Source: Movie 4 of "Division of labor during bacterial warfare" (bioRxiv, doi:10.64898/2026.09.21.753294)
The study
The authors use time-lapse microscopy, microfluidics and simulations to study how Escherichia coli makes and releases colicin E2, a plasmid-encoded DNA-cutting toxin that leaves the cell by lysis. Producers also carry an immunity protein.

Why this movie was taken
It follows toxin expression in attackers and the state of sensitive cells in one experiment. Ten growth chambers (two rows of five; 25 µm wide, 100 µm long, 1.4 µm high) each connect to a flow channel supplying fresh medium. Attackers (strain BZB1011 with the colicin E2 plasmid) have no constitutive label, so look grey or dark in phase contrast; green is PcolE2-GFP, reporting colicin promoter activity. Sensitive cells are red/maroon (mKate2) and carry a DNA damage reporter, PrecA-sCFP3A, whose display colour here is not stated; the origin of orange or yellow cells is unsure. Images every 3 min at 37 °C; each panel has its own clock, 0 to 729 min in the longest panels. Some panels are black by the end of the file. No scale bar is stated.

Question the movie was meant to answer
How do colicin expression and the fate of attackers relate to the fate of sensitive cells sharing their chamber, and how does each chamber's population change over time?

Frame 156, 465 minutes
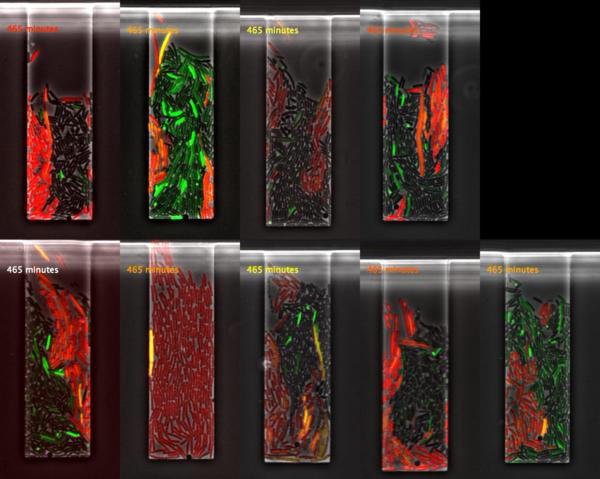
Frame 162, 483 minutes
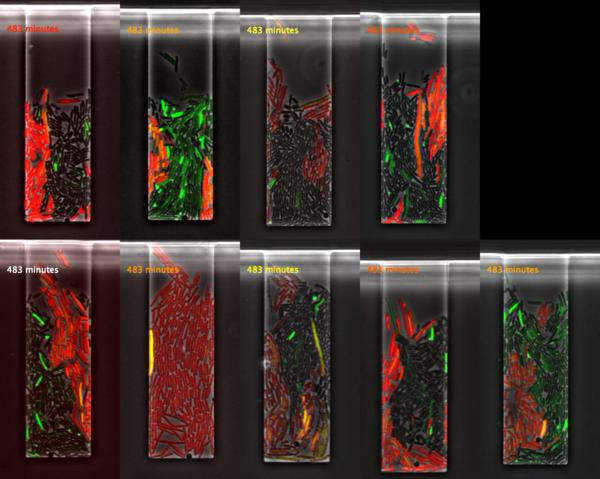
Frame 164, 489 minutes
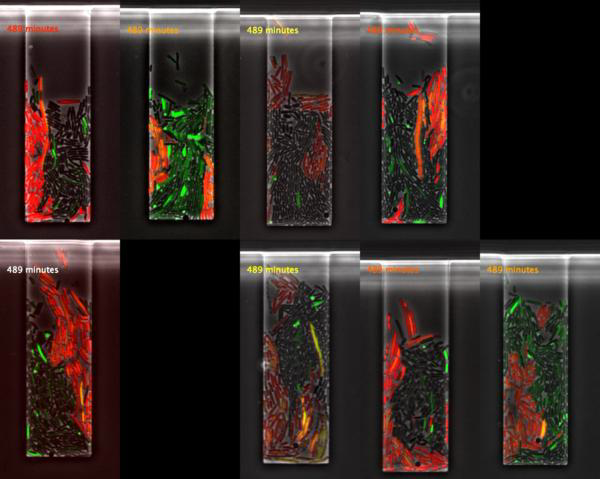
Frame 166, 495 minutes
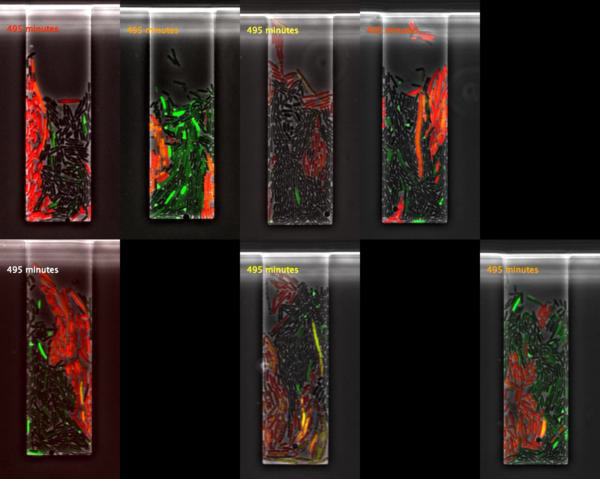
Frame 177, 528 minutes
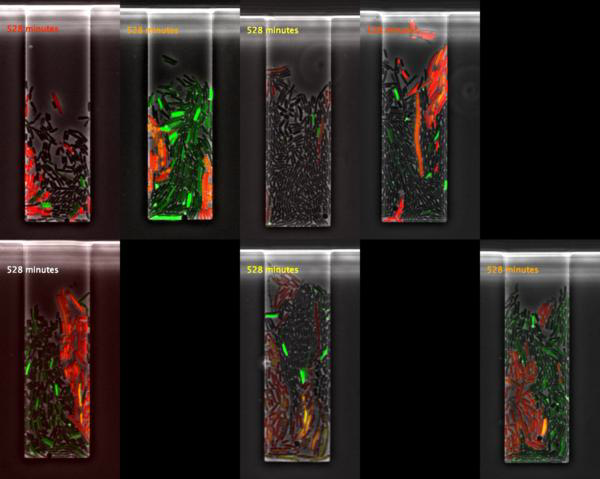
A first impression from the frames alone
Colicin promoter activity rises, relaxes and rises again in the same attacker population. Seen: PcolE2-GFP spreads through most attackers from about 150-279 min, becomes patchy by 372, then climbs from about 405 to cover most attackers until recording ends at 534, when few targets remain. Inference: the population may behave as an excitable or delayed-feedback system in which release of a DNA-cutting toxin re-triggers SOS in incompletely protected kin, followed by a quiet period while GFP and damage are diluted. With only two waves in one chamber, periodicity cannot be claimed.

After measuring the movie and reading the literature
Toxin-gene activity rises again in surviving attackers
In one chamber of toxin-making bacteria, toxin-gene activity rose, faded and rose again across many cells already living there; the paper's own graph plots this later rise without discussing it, and its cause is untested.

What caused the late rise was not tested: there is no nuclease-dead or immunity control, no raw-image lineages, and the only trigger test possible gave no support. What follows is one chamber, the one in the authors' Figure 6A-C.

After a first attacker lyses at about 129 minutes, sensitive cells are damaged and surviving attackers switch on the colicin promoter. The first reader saw this fade and return. In attacker areas the green fraction peaks at 186 minutes, again at 276, sinks to 0.15 at 393 and reaches 0.60 at 471: three main excursions, not two. The last is mostly dim; about half of attacker area passes the low threshold and 0.10-0.14 is bright, against up to 0.6 in the bottom zone in the first wave. It dips after 480, when cells at the mouth are swept out.

Display changes are an unlikely cause: background is flat and chambers do not on average move together, though two chambers correlated positively with this one in late windows and one strongly negatively, and glow from neighbours may add a little. Image-flow tracing puts the brightening attackers inside the chamber earlier. Between 396 and 432 minutes, 47 of 77 cell-sized founder regions rose and 5 fell, in both halves of the chamber. Across all 87 windows, the eight broadest rises end at 420-441 minutes; the earlier rise ending at 270 is close behind. So a few bright cells multiplying is a poor explanation. Tracing errors (about 20% strayed into red) and smooth flow rule out single-lineage claims.

Mechanism: E2 is autoinduced by clonemates' colicin, and three lysis marks precede the rise. But later lysis events as a group were not followed by rising GFP. Regions bright earlier were slightly more, not less, likely to be bright again (0.49 versus 0.39), which speaks against a refractory period. Stochastic pulsing or crowding may suffice. Movie 5 shows small, irregular repeats in attackers without a visible sensitive strain, so recurrence in kind does not need targets.

The source plots the late rise in Figure 6C but discusses only the first boost. Switching hotspots in E2 producers were known. What remains is an unremarked, broad later episode of known behaviour. The excitable-system idea is a hypothesis that these data do not support; lineage tracking in many chambers with nuclease-dead colicin would decide it.

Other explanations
1. Independent stochastic pulses (about 28%): for, exponential on/off times in the paper, irregular intervals, small repeats without targets in Movie 5. Against, 47 of 77 regions up and 5 down in one 36-min window; correlated sisters could inflate it. 2. Clonal expansion or arrival of bright cells (about 5%): against, dim founders brightened over many regions and trace inside the chamber. 3. Shared medium, focus or exposure change (about 7%): against, mean detrended between-chamber r 0.01, -0.07, -0.06 (p 0.38, 0.82, 0.69). For it: this chamber correlated 0.37-0.50 with panel row0 col3 or row1 col4 in late windows, but -0.67 to -0.71 with row1 col2, and low display contrast elsewhere weakens the test. 4. Crowding, nutrient shortage or debris as the shared influence, inside the 60%: not tested. 5. Excitable or delayed-feedback oscillator (about 8%, overlaps the above): peaks 90, 96 and 99 min apart in one chamber cannot show a period; no quiet memory: regions bright at 276 min were bright at 441 in 0.49 versus 0.39 for dim ones, the opposite of refractoriness.

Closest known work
Nearest: PMC5292716, Bayramoglu 2017 (opened, passages): time-lapse of colicinogenic cells including autoinducer E2 shows dynamic hotspots and lineages switching on and off. Same: recurrent expression in E2 producers. Differs: expresser number roughly constant. Left as new: one quantified, broad late rise in a flow-fed chamber with targets, and even that is already plotted in the source's Fig 6C. PMC7372221, Granato 2020 (opened): mass lysis triggered by a rival's DNase colicin, and states E2 autoinduction by clonemates citing Pugsley 1983 (not opened); no relapse. PMC4353708 (opened, passages): heterogeneous E2 expression at low mitomycin C, synchronous within 15 min at high dose; external inducer. PMC7055308 (opened, passages): release timing in competition; no repeat wave in passages read. PMC2994835 and PMC6921034 seen only in search results.

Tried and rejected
First attacker mask counted empty chamber and exaggerated the fall at 480-486 min; replaced by zones. A zone script failed. My four hand-picked comparison windows (13 of 55, 23 of 68, 18 of 75, 27 of 87 up) made the late rise look more unusual than it is; replaced by all 87 windows. Fall of bright GFP after lysis vanished without the first wave. GFP before lysis was weakly higher (39 min: p 0.03 and 0.052), as lysing cells brighten first. Peaks at 411-462 min in several chambers suggested a shared trigger; mean correlation did not support it. Refractory memory: not found. Periodicity not claimed.

